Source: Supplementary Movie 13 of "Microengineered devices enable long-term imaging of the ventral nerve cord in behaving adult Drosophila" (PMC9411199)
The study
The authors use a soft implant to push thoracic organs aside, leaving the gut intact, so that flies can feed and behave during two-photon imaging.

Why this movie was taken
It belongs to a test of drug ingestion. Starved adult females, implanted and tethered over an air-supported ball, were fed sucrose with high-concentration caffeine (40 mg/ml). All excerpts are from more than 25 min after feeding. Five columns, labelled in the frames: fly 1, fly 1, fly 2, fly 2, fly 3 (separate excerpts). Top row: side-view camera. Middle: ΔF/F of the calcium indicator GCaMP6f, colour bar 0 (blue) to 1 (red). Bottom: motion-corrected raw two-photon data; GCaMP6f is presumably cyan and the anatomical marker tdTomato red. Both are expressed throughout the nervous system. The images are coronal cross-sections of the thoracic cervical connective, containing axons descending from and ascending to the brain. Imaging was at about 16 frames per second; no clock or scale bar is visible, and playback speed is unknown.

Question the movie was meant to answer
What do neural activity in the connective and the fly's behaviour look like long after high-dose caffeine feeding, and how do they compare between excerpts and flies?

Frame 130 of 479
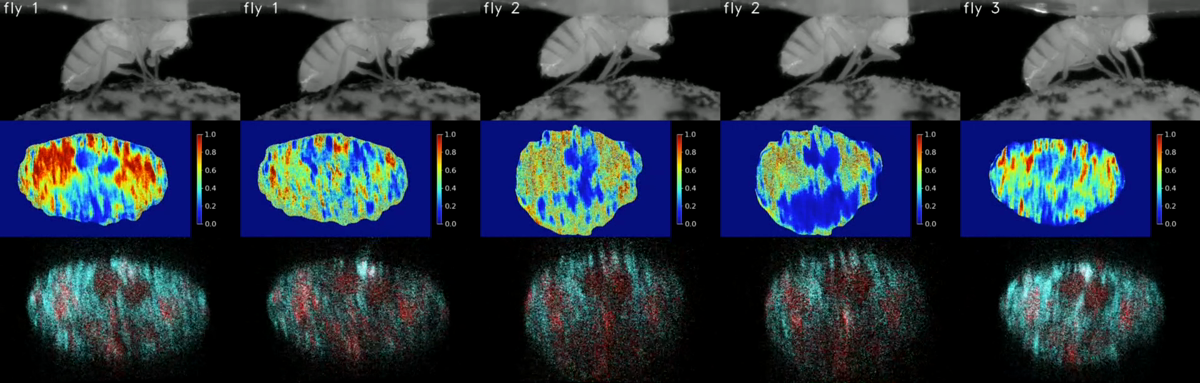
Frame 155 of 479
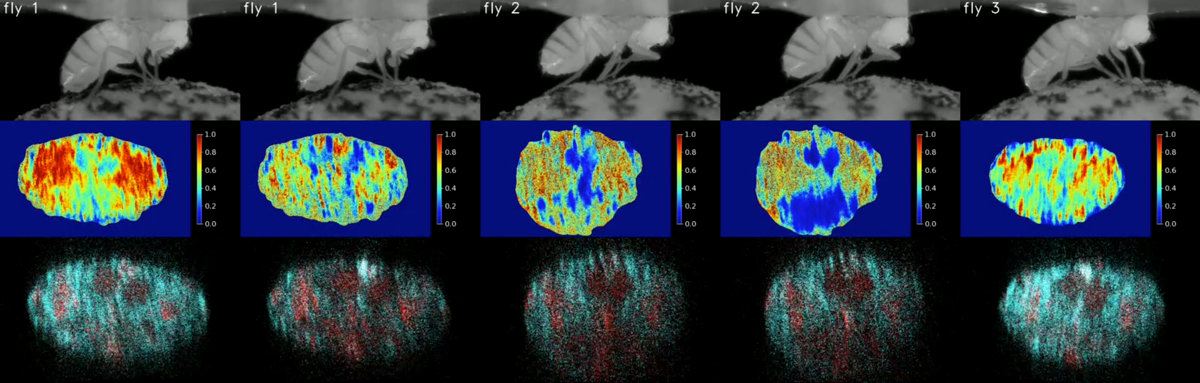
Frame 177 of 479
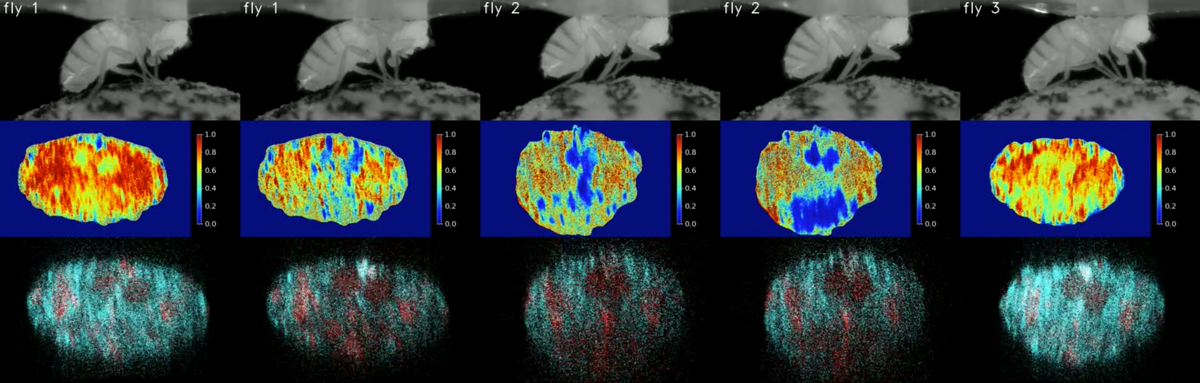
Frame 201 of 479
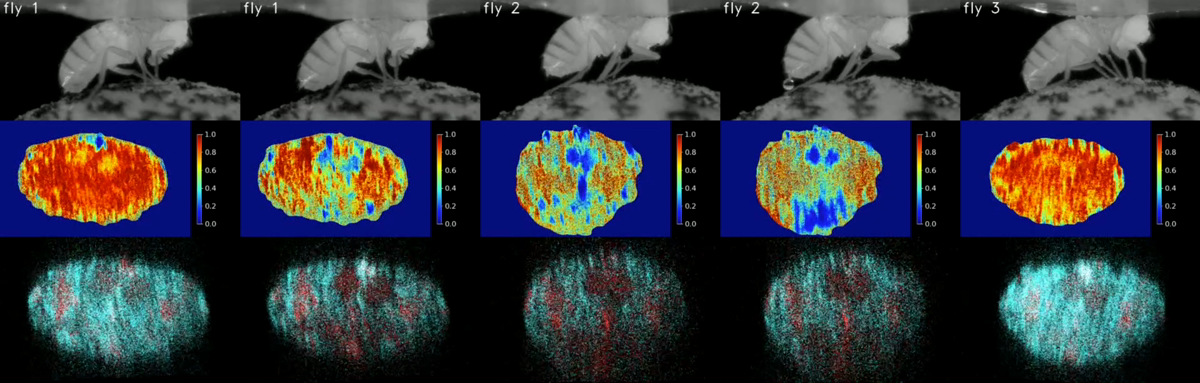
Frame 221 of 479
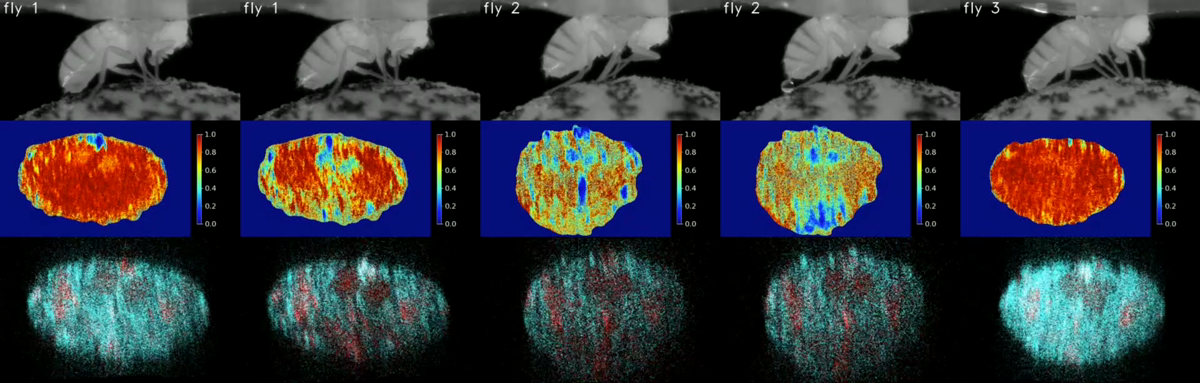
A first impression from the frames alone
An initially active dorsal midline bundle loses calcium as its neighbours rise. In fly 1's first excerpt this bundle starts near the top of the ΔF/F range, becomes a low island by about frame 201 and stays low almost to the end. The second excerpt seems to repeat this: its dorsal midline becomes low around frames 151-260 and its bright raw spot weakens near the peak, then stands out again by about frame 358. The recovery in the second excerpt is not described in the notes. Tonic firing stopped by depolarisation block or inhibition would lower calcium here, so the bundle may report a functional shutdown within the wave. That explanation is inference.

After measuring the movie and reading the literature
Dorsal nerve bundle dims during caffeine wave
In one of five caffeine-wave excerpts a bright bundle of nerve fibres loses calcium signal while its neighbours flare up, but the same bundle makes drops as deep (though shorter) without a wave, its timing differs in the fly's second wave, and the paper already plots the first fall.

The decisive test, voltage from identified axons, cannot be run here, and one test I added goes partly against my reading: the wave-time fall lasts longer than ordinary drops of the same bundle.

About half an hour after a large caffeine meal, most axons in the fly's neck connective fill with calcium in a slow wave. Does one dorsal midline bundle in fly 1 do the opposite, and does the wave shut it down?

In the first excerpt it does the opposite. Raw GCaMP in the bundle falls by a third (199 to 132) around frame 132 while lateral, ventral and giant-fibre axons rise. Displayed red dips too, but red follows green across the section; once that is removed the anatomical marker is steady (96 to 93) and nothing moves. The calcium loss is real. It runs against rising neighbours in 1 of 5 excerpts. Lasting falls appear in 3 of 5, two of them while the lateral tracts already fade; fly 3's bundle rises.

The second excerpt was misread. The bright bundle stays high through about frame 220; the early blue patch is a thinner profile, low from the start. The true fall comes at frames 254-259 and is largest in a different sub-bundle. It follows the ventral half-rise by about 50 frames, where the first preceded it by 23. That mismatch meets the first reader's own criterion for doubting a direct link. The recovery is slight and mostly contrast.

Deep drops do not need a wave. The same bundle, registered in that fly's recordings before, during and just after feeding, drops 38, 50 and 38%, against 35% in the wave: 3 of 3. Over all wave-free columns, 6 of 11 exceed the wave's drop. But lasting drops are rarer: 1 of 11 match it, and 0 of 3 for this bundle. So depth is ordinary; persistence may not be. Movie 12's last column is the first excerpt again and adds no replicate.

The paper already plots the first event: the Dorsal trace in Fig. 4i and Supplementary Fig. 13e is high, then falls as the others climb, after similar swings some 20 s earlier. The text mentions only a dorsomedial start. The second wave is unplotted.

Seen: a calcium fall in fly 1. Inferred: that the bundle carries its own on/off activity, perhaps behavioural-state signals as in known ascending neurons, which ended around each wave (60%). Untested: silencing by the wave (25%) or depolarisation block (7%). Two waves in one fly cannot decide.

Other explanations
1. Wave-linked silencing (inhibition or lost drive): 25%. For: unusually lasting falls, in 2 of 2 fly 1 waves. Against: lag and sub-bundle inconsistent; absent in fly 3 and in one fly 2 excerpt; equally deep drops without waves.
2. Depolarisation block: 7%. For: high signal then loss as neighbours are recruited resembles mouse interneurons entering block. Against: b1 stays at 121 or more in the wave versus 65 before feeding, so it is not shown to be silent, though neighbour spill may add signal. Needs voltage; cannot be run here.
3. Optical loss, motion, bleaching: under 3%.
4. Display effects: account for the misread 'low from f151' and the apparent recovery in excerpt 2, not for the raw fall in excerpt 1.
5. Behaviour change: about 5% as sole direct cause. Side-view motion peaks at f89 and f123, 43 and more than 130 frames before the falls, so no consistent link; internal state is not visible.

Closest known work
Nearest: PMC9411199 (source, opened) plots the excerpt 1 dorsal fall and names the region as first active. Left as new: the late fall in the second fly 1 wave, the differing sub-bundle, and the comparison with wave-free drops.
PMC10076225 (opened, passages): ascending neurons encode behavioural states; supports spontaneous state-linked connective activity, but no caffeine and no identification of this bundle.
PMC5579280 (opened, passages): spreading depolarisation shuts down locust thoracic ganglia in chill coma; wave-linked shutdown, but cold, with potassium and voltage rather than per-tract calcium.
PMC12295800 (opened, passages): mouse slice interneurons enter depolarisation block before principal cells are recruited; voltage measured, no insect.
PMC3236231 (abstract only): loss of potassium control in fly brain under ouabain or anoxia.

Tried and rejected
Red-channel fall as proof of an optical loss: rejected, matches the general green-to-red slope. M12 late column as replicate: rejected, same recording. Low midline in excerpt 2 from f151: different profile. Recovery in excerpt 2: slight. First null chose the most variable pixels, a bias; redone with marker-chosen pixels, then with the identical registered bundle and a persistence measure, which weakened my first reading. My earlier statement that falls of this size occur in all wave-free columns was too broad: 6 of 11. First ROI script failed on an import, rerun as a check.

